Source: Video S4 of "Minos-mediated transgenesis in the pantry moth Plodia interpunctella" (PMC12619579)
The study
The authors inject early moth embryos with mRNA for the Minos transposase plus a donor plasmid, then breed the injected animals and screen their descendants for fluorescent markers, to test Minos as a tool for making transgenic moths.

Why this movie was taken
It documents screening of live second-generation (G2) larvae from the line made with a two-marker plasmid, in the white-eyed wFog strain. One marker is mBaoJin, a green fluorescent protein under a 1 kb promoter fragment of the Plodia silk gene Fibroin-L (FibL). The other is mCherry, a red protein under 3xP3, a promoter used to mark eyes and glia. The channels are shown one after the other, not side by side: first the GFP filter set (blue/green), then the RFP filter set (red), both at normal speed, then a zoom in the red channel on larval heads at 0.3X speed. Screening was done on a fluorescence stereomicroscope. No clock or scale bar is visible in the frames supplied; the larval instar is not stated. The paper does not identify the irregular fragments around the larvae.

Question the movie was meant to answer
Where in the living larvae, if anywhere, is each marker visible, and how readily can it be seen from outside?

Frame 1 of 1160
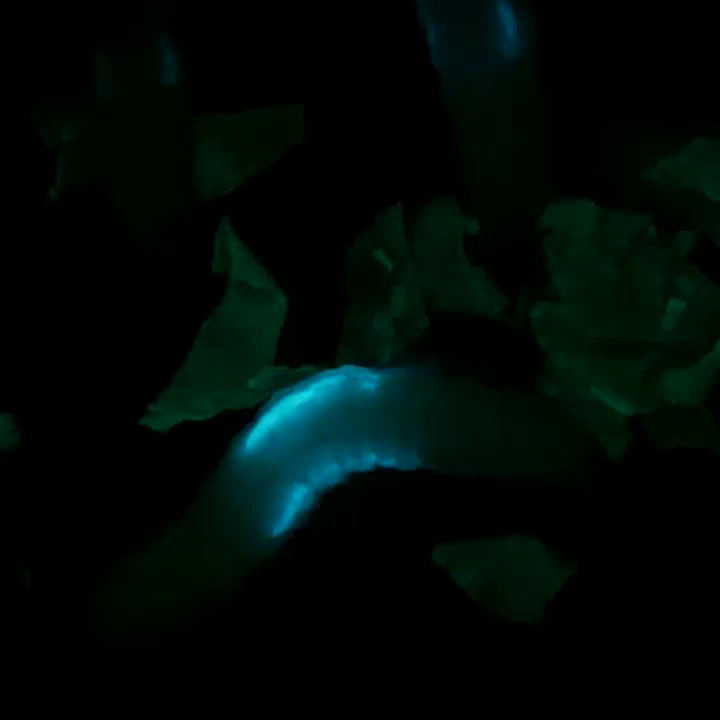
These are living second-generation moth larvae, and the organ on show is probably the silk gland. In caterpillars this is a pair of long tubes, modified labial glands, running along either side of the gut and joining at the spinneret under the head. In silkworms and other moths, giant polyploid cells of the posterior gland make fibroin, including the light chain FibL, the middle gland adds sericins, and the anterior duct carries the silk forward. The experiment asks whether 1 kb of FibL promoter confines mBaoJin to the fibroin-producing cells, and whether 3xP3-mCherry marks eyes and glia. wFog larvae lack the eye pigment that could mask an eye signal.

At this moment the FibL promoter has already driven strong mBaoJin accumulation, bright enough to see through intact cuticle. In the curved larva, signal runs as two bands, one per flank, within a limited mid-body stretch, while both ends stay nearly dark. That fits paired posterior glands rather than whole-body autofluorescence; the haze between the bands is probably scattered light. The lumpy band on the inside of the bend suggests a folded tube. Two other larvae show weaker flank patches, perhaps because they lie out of focus. The surrounding fragments glow only dimly, and mCherry cannot be judged with this filter set.

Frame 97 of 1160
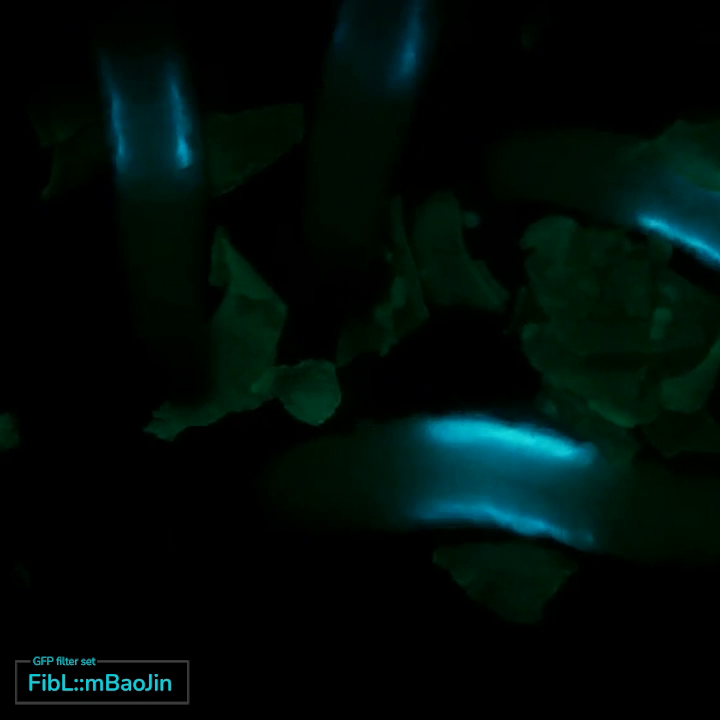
The larvae are crawling, and the silk glands ride along inside them. The central larva relaxes from a tight bend to a shallow one in the same direction and slides lengthwise, yet its two mBaoJin bands keep their place on the flanks and their limited mid-body extent. The label therefore belongs to a fixed internal organ, not to moving gut contents.

The scalloped band smooths as the bend opens, so the lumps I read as a folded tube probably owe much to body-wall compression.

A second larva now shows the same paired bands, and a fourth shows one bright flank, its partner perhaps hidden by its posture. This repetition supports inherited, gland-restricted FibL promoter activity. The second larva's brightening comes with its movement into better view; new mBaoJin synthesis and folding would be too slow. If these larvae are advancing head first, the long dark leading stretch would contain the unlabelled anterior gland and duct, but the heads are not resolved.

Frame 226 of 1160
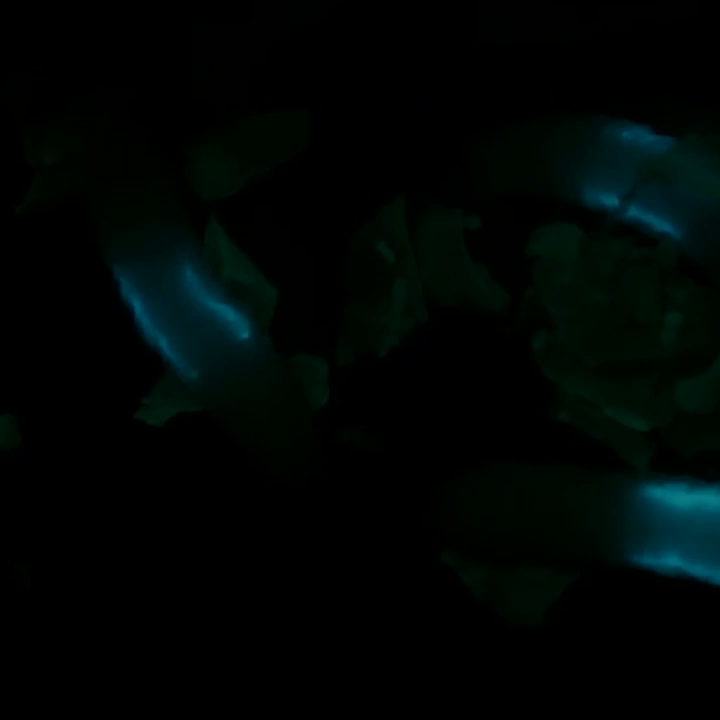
The larvae crawl in bursts, and the glands bend and travel with the body. The left-hand larva turns its dark leading end first, then its labelled midsection follows round the curve, exposing a dark trailing stretch too. That supports the leading end being the head, with mBaoJin limited to one internal region, probably the posterior silk gland. The lower larva shifts quickly, nearly stops, then moves off again.

The right-hand larva now shows both flanks labelled, and the top one briefly showed both before withdrawing, so one-sided signal reflected posture rather than one-sided expression.

Scalloping reappears along both flanks even in the nearly straight lower larva, so I overcredited bending at frame 97; gland folding, cuticle folds or both could produce it.

Larvae and fragments finally dim together, most likely a video fade, so FibL-driven mBaoJin itself has not dropped.

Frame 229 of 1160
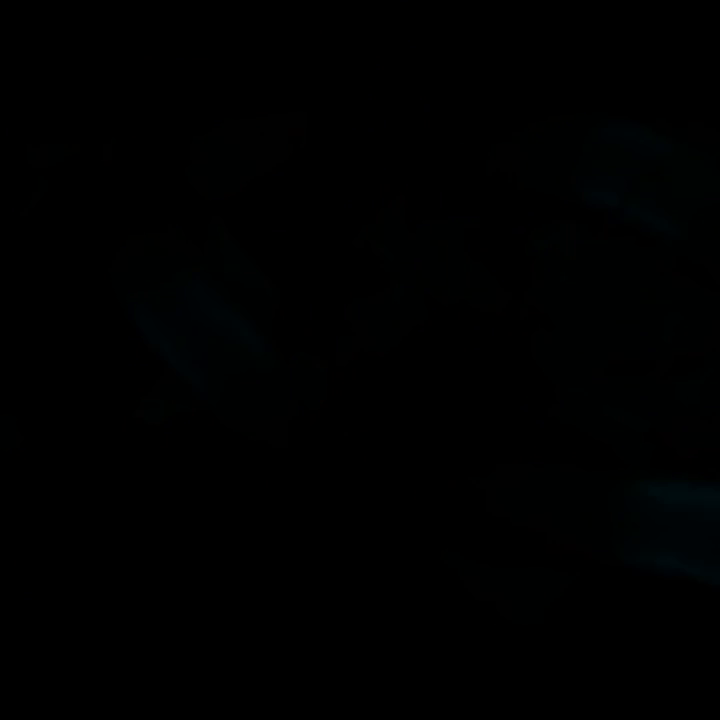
The silk glands show no biological change over these three frames. Larvae and fragments darken together almost to black while the larvae barely move, confirming the video fade suspected at frame 226. Loss of mBaoJin would require protein breakdown, bleaching or secretion, and none of these should dim the unrelated fragments in step with the glands. mBaoJin is also known from other work to be unusually photostable.

With brightening, the last trace still shows paired flank bands in the same body region of three larvae, with the visible ends near fragment level. So the GFP part closes with FibL-driven mBaoJin still confined to what is probably the posterior silk gland. Weak expression elsewhere cannot be excluded from so faded a picture, and the 3xP3-mCherry question remains untested.

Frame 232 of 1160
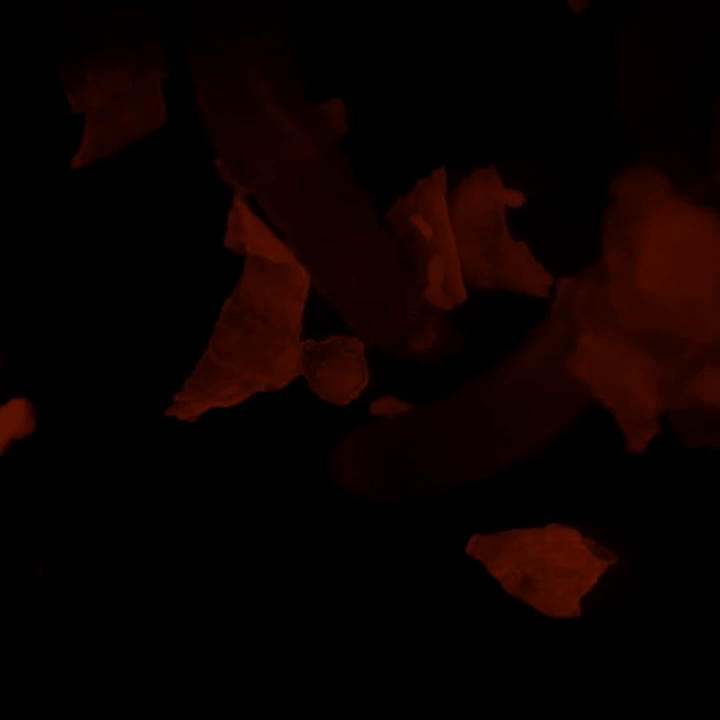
The question now moves from silk gland to nervous system: the movie has cut to a different scene with the RFP filter set, still fading in, so the rising brightness is not mCherry synthesis. The 3xP3 promoter carries three binding sites for Pax6-type eye regulators. In other insects it works in photoreceptors and often glia, and in Plodia larvae 3xP3 lines light up stemmata (the simple larval eyes at the sides of the head) and nerve ganglia (PMC9816379).

One candidate is already present. The upper larva's free end carries a faint diffuse patch brighter than its trunk, with a tiny point just beside the tip. That could be brain and stemma in a head, but a fragment or head-capsule autofluorescence could look the same in so dark a picture. Two larval bodies are otherwise dim and fairly even, without the paired flank bands, so mBaoJin is not obviously bleeding into this channel. The fragments outshine them, probably through autofluorescence, perhaps from plant-based food. With the heads unidentified, weak or hidden mCherry cannot be excluded elsewhere.

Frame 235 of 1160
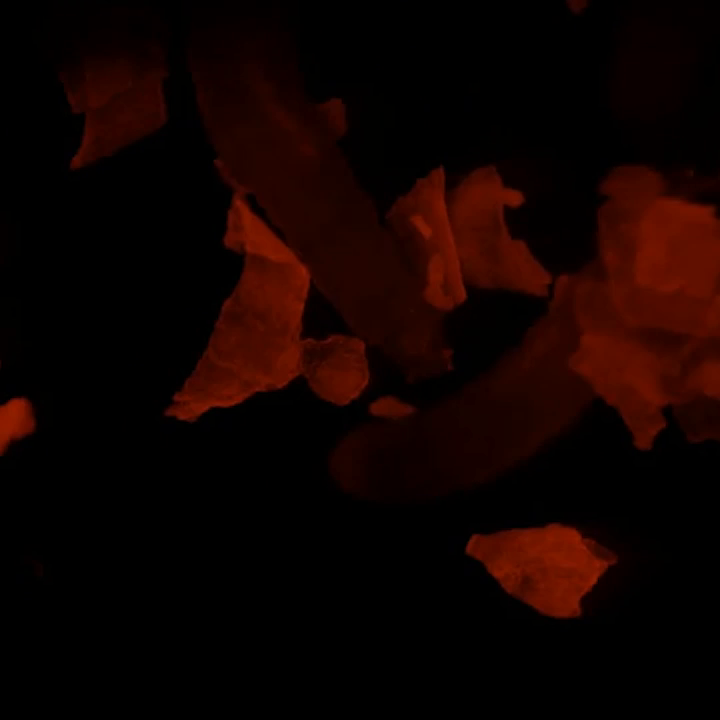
The larvae still show no mCherry source that can be firmly assigned to eyes or glia. Bodies and unrelated fragments brighten together as the fade-in continues, so this is not 3xP3 promoter activity rising, and three frames are far too short for mCherry to be made and mature.

The diffuse patch at the upper larva's end has dimmed relative to the trunk, and that end now shows a ragged corner edged with small bright points. The end has shifted, so a turning head could hide a deep signal and bring surface structures into view; unstable compression during the fade could add to this. The change neither supports nor excludes mCherry.

The lower larva's free, rounded end contains no bright spot, but unless it is the head this says nothing about the stemmata. A faint lengthwise streak within the upper larva's outline appears in both frames. Silk gland, gut contents, a cuticle fold or an overlapping fragment could cause it, and calling it nerve-cord glia would be premature. The fragment pile shifts slightly, possibly pushed by a larva.

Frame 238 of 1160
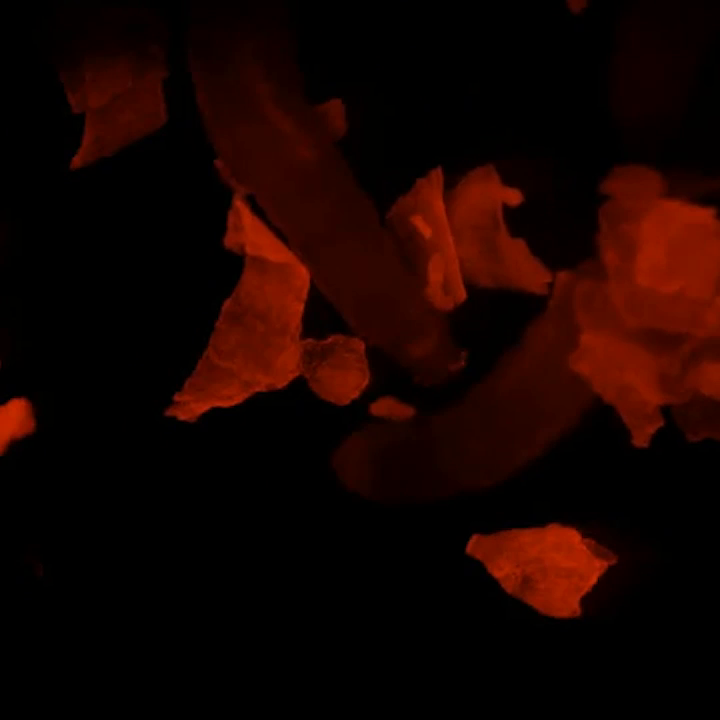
The upper larva pushes its free end slightly forward, and the ragged corner moves with it while nearby fragments stay almost still. That makes the corner more likely part of the animal, perhaps mouthparts, a stemmatal region or a leg, although a scrap stuck to the larva would also travel. This is probably the head end.

A faint diffuse patch is again visible just behind the corner, so its dimming at frame 235 probably reflected head angle or the dim, compressed picture. 3xP3-driven mCherry in brain glia or stemmata, seen through cuticle, could produce such a glow, but so could autofluorescence of a sclerotized head capsule. The tiny bright points on the corner are equally ambiguous, and no paired eye spots are resolved.

The lower larva barely shifts, and its rounded end still lacks a discrete source. Larvae and fragments continue brightening together with the fade-in, so this is not rising mCherry expression.

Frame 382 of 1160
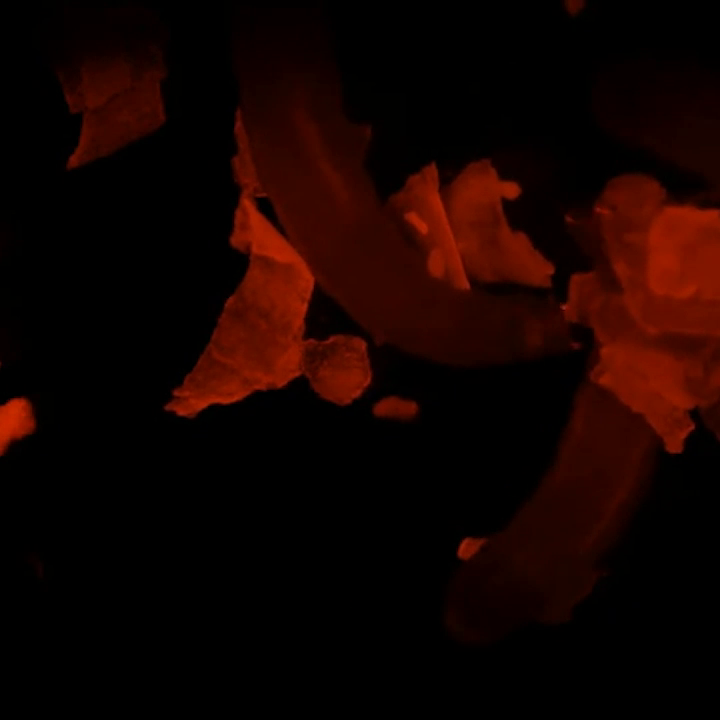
The larvae are sweeping their bodies about, and this movement sorts animal signal from debris. The upper larva swings its leading end toward the fragment pile, back, and toward the pile again, as a searching caterpillar does. The small bright points stay with that end throughout, brightening and vanishing as it turns, and two now sit on opposite sides of the tip. 3xP3-driven mCherry in the stemmata would behave this way, but so could autofluorescent mouthparts or legs. The diffuse patch behind them recurs too, consistent with brain glia or head-capsule glow.

The lower larva briefly draws its hidden end out of the pile, showing a similar patch, then tucks it back. That end is probably its head, so the rounded end I checked for eye signal was probably the rear.

The upper larva's lengthwise streak shifts with its body while fragments stay put, ruling against an overlapping fragment, and the lower larva now shows one too, within a mid-body stretch. The upper streak runs to one side of the midline. That position suits a silk gland, the organ mBaoJin marked in the first scene, better than midline nerve-cord glia; gut or a cuticle fold remains possible.

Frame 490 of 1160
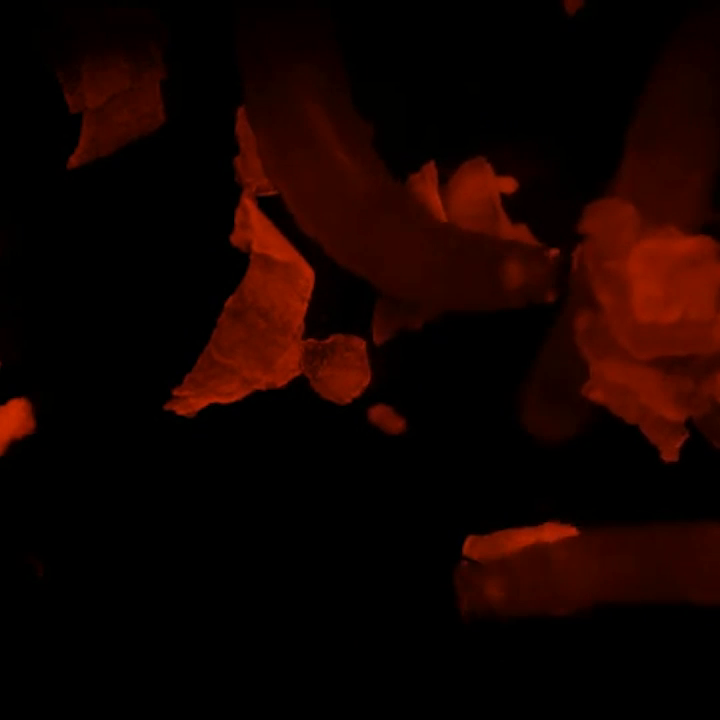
The searching larvae now give better evidence that some signal belongs to the head, and the best candidate is 3xP3-mCherry in the brain or its glia. The upper larva swings away from the pile, sweeps down among the fragments and returns, ending with a compact rounded patch near its midline, just behind a tip with small bright points at opposite corners. A newcomer brings its head against a fragment and shows a similar patch and points, although its points are hardly visible once it lies alongside. This repetition argues against stuck debris.

A compact patch set back from the tip suits internal nervous tissue seen through cuticle better than general head-capsule glow. Its brightness varies as the head turns and changes depth, too quickly for new expression. The points could be stemmata, but autofluorescent mouthparts or legs remain possible without a non-transgenic sibling.

The lower larva withdraws quickly toward the pile; a similar rounded, patchless end later protrudes below it, consistent with being a rear end.

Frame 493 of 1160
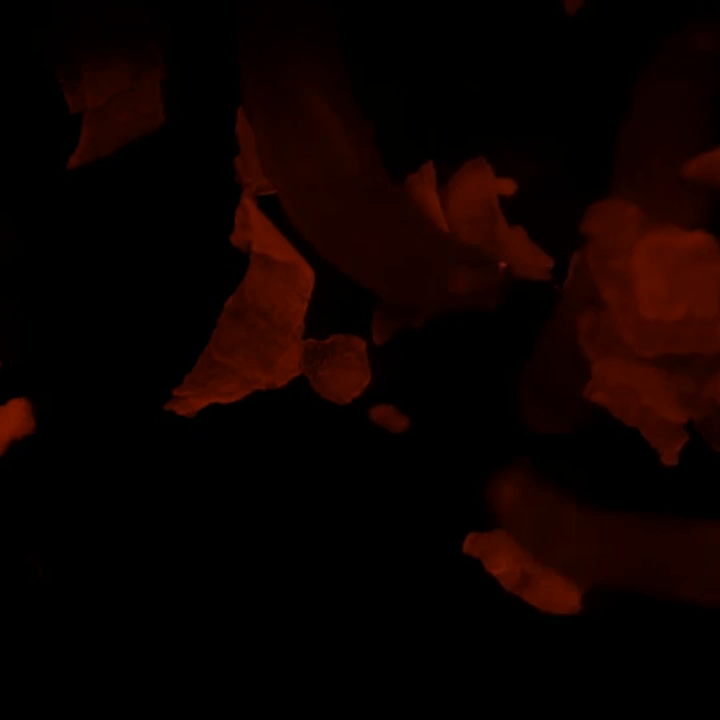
Two larvae have moved their heads, and the candidate 3xP3-mCherry patch has travelled with one of them. The upper larva's tip is drawn back toward its body; the patch, though fading, keeps about the same distance behind it, and one bright point stays at the tip's edge. That again fits a structure fixed inside the head, such as brain or its glia, and argues against debris, but it still does not separate mCherry from autofluorescence.

The newcomer flicks its head across its fragment, which turns as the head passes over it and was probably pushed by the larva. The head ends on the other side, blurred with only a diffuse glow, likely because it moved fast or lifted out of focus, so losing the compact patch and points says nothing about expression.

Larvae and unrelated fragments darken in step, indicating another video fade, not mCherry loss.

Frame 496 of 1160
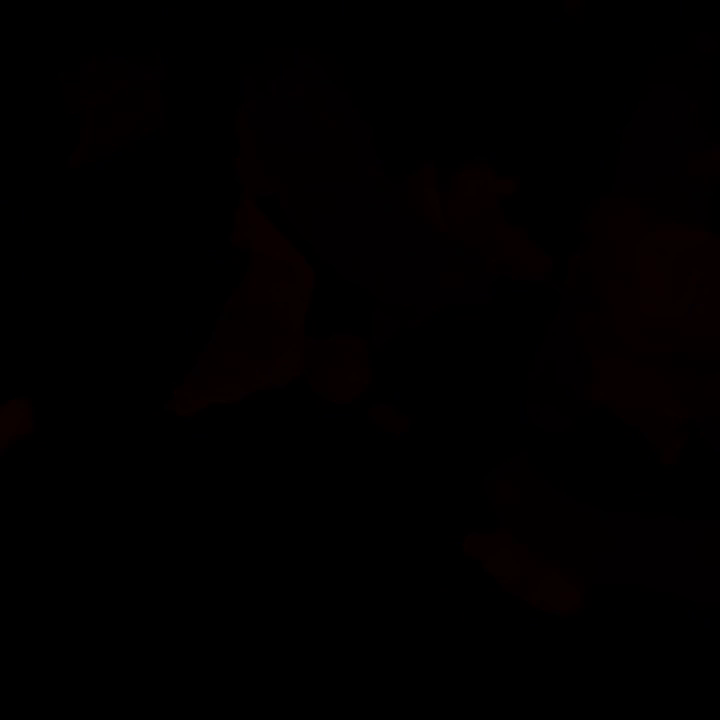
The larvae show no clear biological change here; they hardly move while animals and unrelated fragments darken together almost to black. That confirms the fade suspected at frame 493, so neither mCherry breakdown nor promoter shut-off needs to be invoked.

The last visible trace still favours a local head signal. The upper larva keeps a small patch behind its tip that stands out from its trunk, and the newcomer keeps one near the end of its head. A tiny point also shows briefly at the newcomer's tip as the scene dims, fitting my view at frame 493 that its missing points reflected posture or focus, though one faint point in a compressed picture is weak support. The lower larva's rounded, probably rear, end remains patchless.

So 3xP3-mCherry in brain or glia remains the best candidate for the patches, with stemmata possible for the points. Both are far harder to see from outside than the mBaoJin-filled glands, and the fragments outshine the patches. Autofluorescence is not excluded.

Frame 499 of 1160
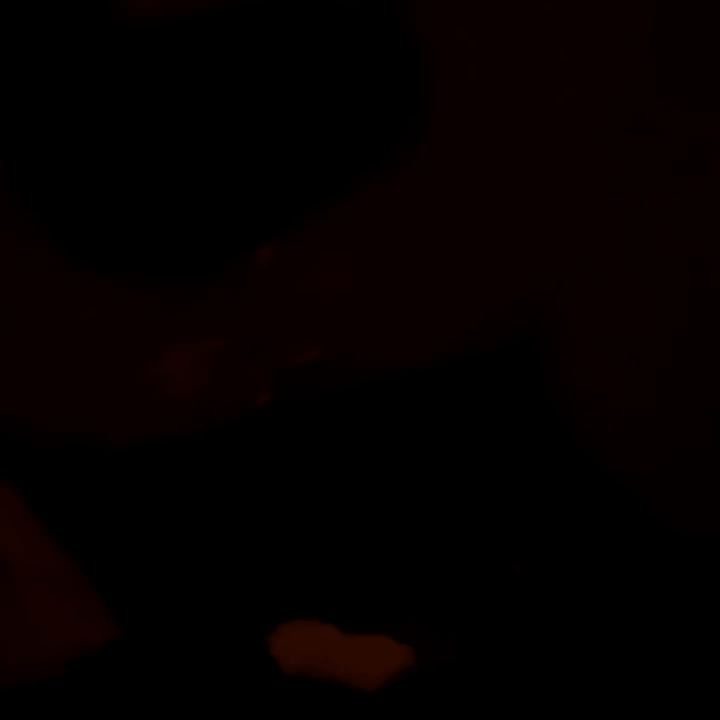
The scene has cut to the magnified, slowed view, and it probably shows two larvae meeting head to head, so these heads cannot be matched to earlier individuals. Each apparent head carries a diffuse patch set back from its tip, clearer in one animal and barely above the body glow in the other. This repeats the arrangement seen at lower magnification and keeps 3xP3-mCherry in brain or its glia as the leading candidate.

Sharper points lie at the margins where the heads meet. Two may belong to opposite sides of one head and the third to the other, though the overlap makes that assignment uncertain. A pair on the sides of the head would suit mCherry in the stemmata, which wFog larvae would not mask with pigment, but autofluorescent mouthparts remain possible. Nearby fragments still outshine both signals. The low brightness fits another fade-in, so it says nothing about promoter strength.

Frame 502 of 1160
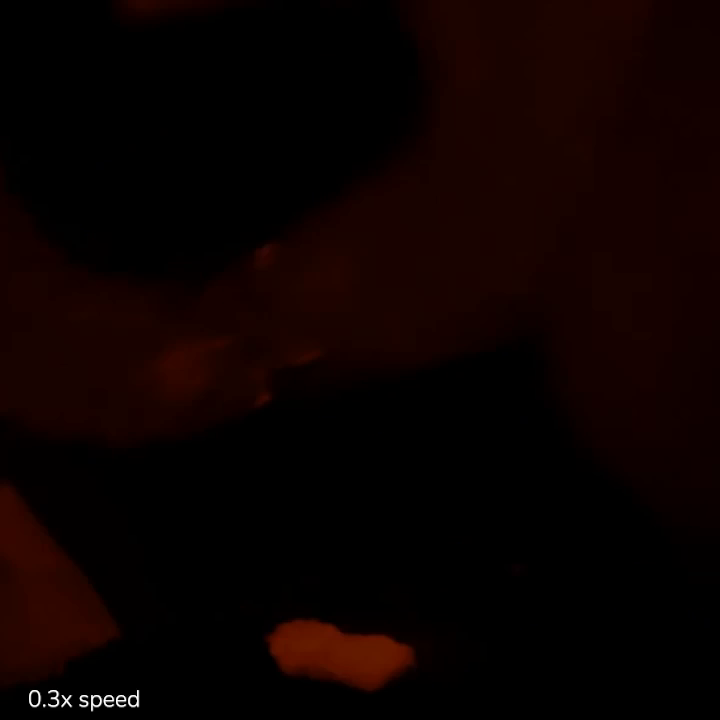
The two larvae have hardly moved: both head patches and all three marginal marks keep their positions relative to each other. The view is now labelled 0.3x, and the slowed playback shows each camera image for about five frames, so this interval probably holds a single image and the stillness says nothing about whether the animals are resting. Bodies and fragments brighten together with the fade-in, so 3xP3-mCherry is not rising.

The clearer picture shows that one animal's patch has a faint streak reaching toward its tip, while the other's is rounder and dimmer. Brain with labelled glia along a nerve could look like this, but so could a head-capsule edge. The marginal marks are not all round; one is a short streak along the side of its head. Lepidopteran larvae typically carry several stemmata per side in an arc, which could blur into a streak, but a mandible or antenna edge would fit equally well.

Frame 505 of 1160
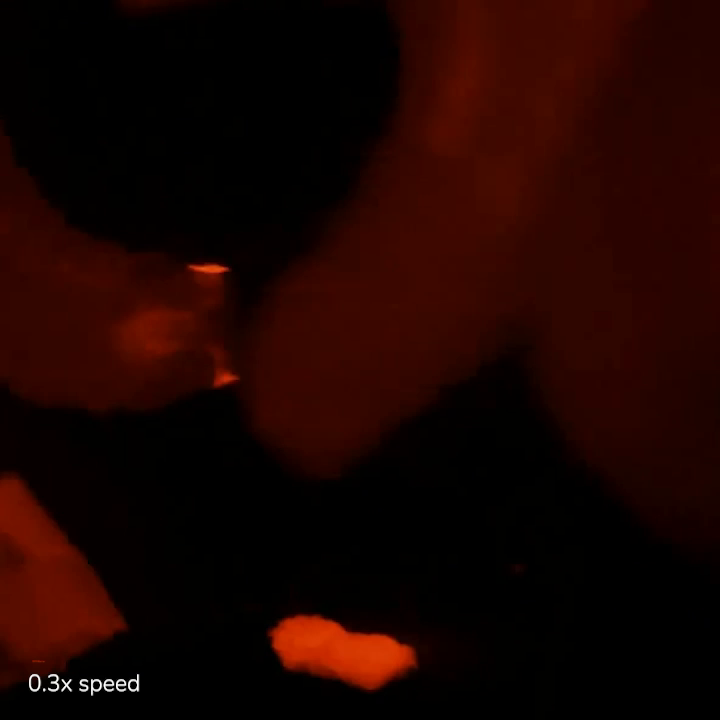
The two larvae have separated, and one head now shows a clear pair of lateral signals, which strengthens the case for 3xP3-mCherry in the stemmata. A bright mark sits on each side of its tip, with the diffuse patch set back between them and faint extensions running inward from the marks. Stemmata wired to a labelled brain or its glia could look like this, but autofluorescent mouthparts or antennal bases seen edge-on remain possible. The second mark was probably hidden by the overlapping head before.

The other larva has swung its end aside, and that end is now blurred, rounded and patchless, probably because the head was moving fast, tilted or left focus. A blank rounded end is therefore weaker evidence for a rear than I assumed at frames 382 and 490.

The change appears as one abrupt step because slowed playback holds each camera image for several frames, so the larvae parted within about one camera interval. Fragments brighten too, so overall brightening is not new expression.

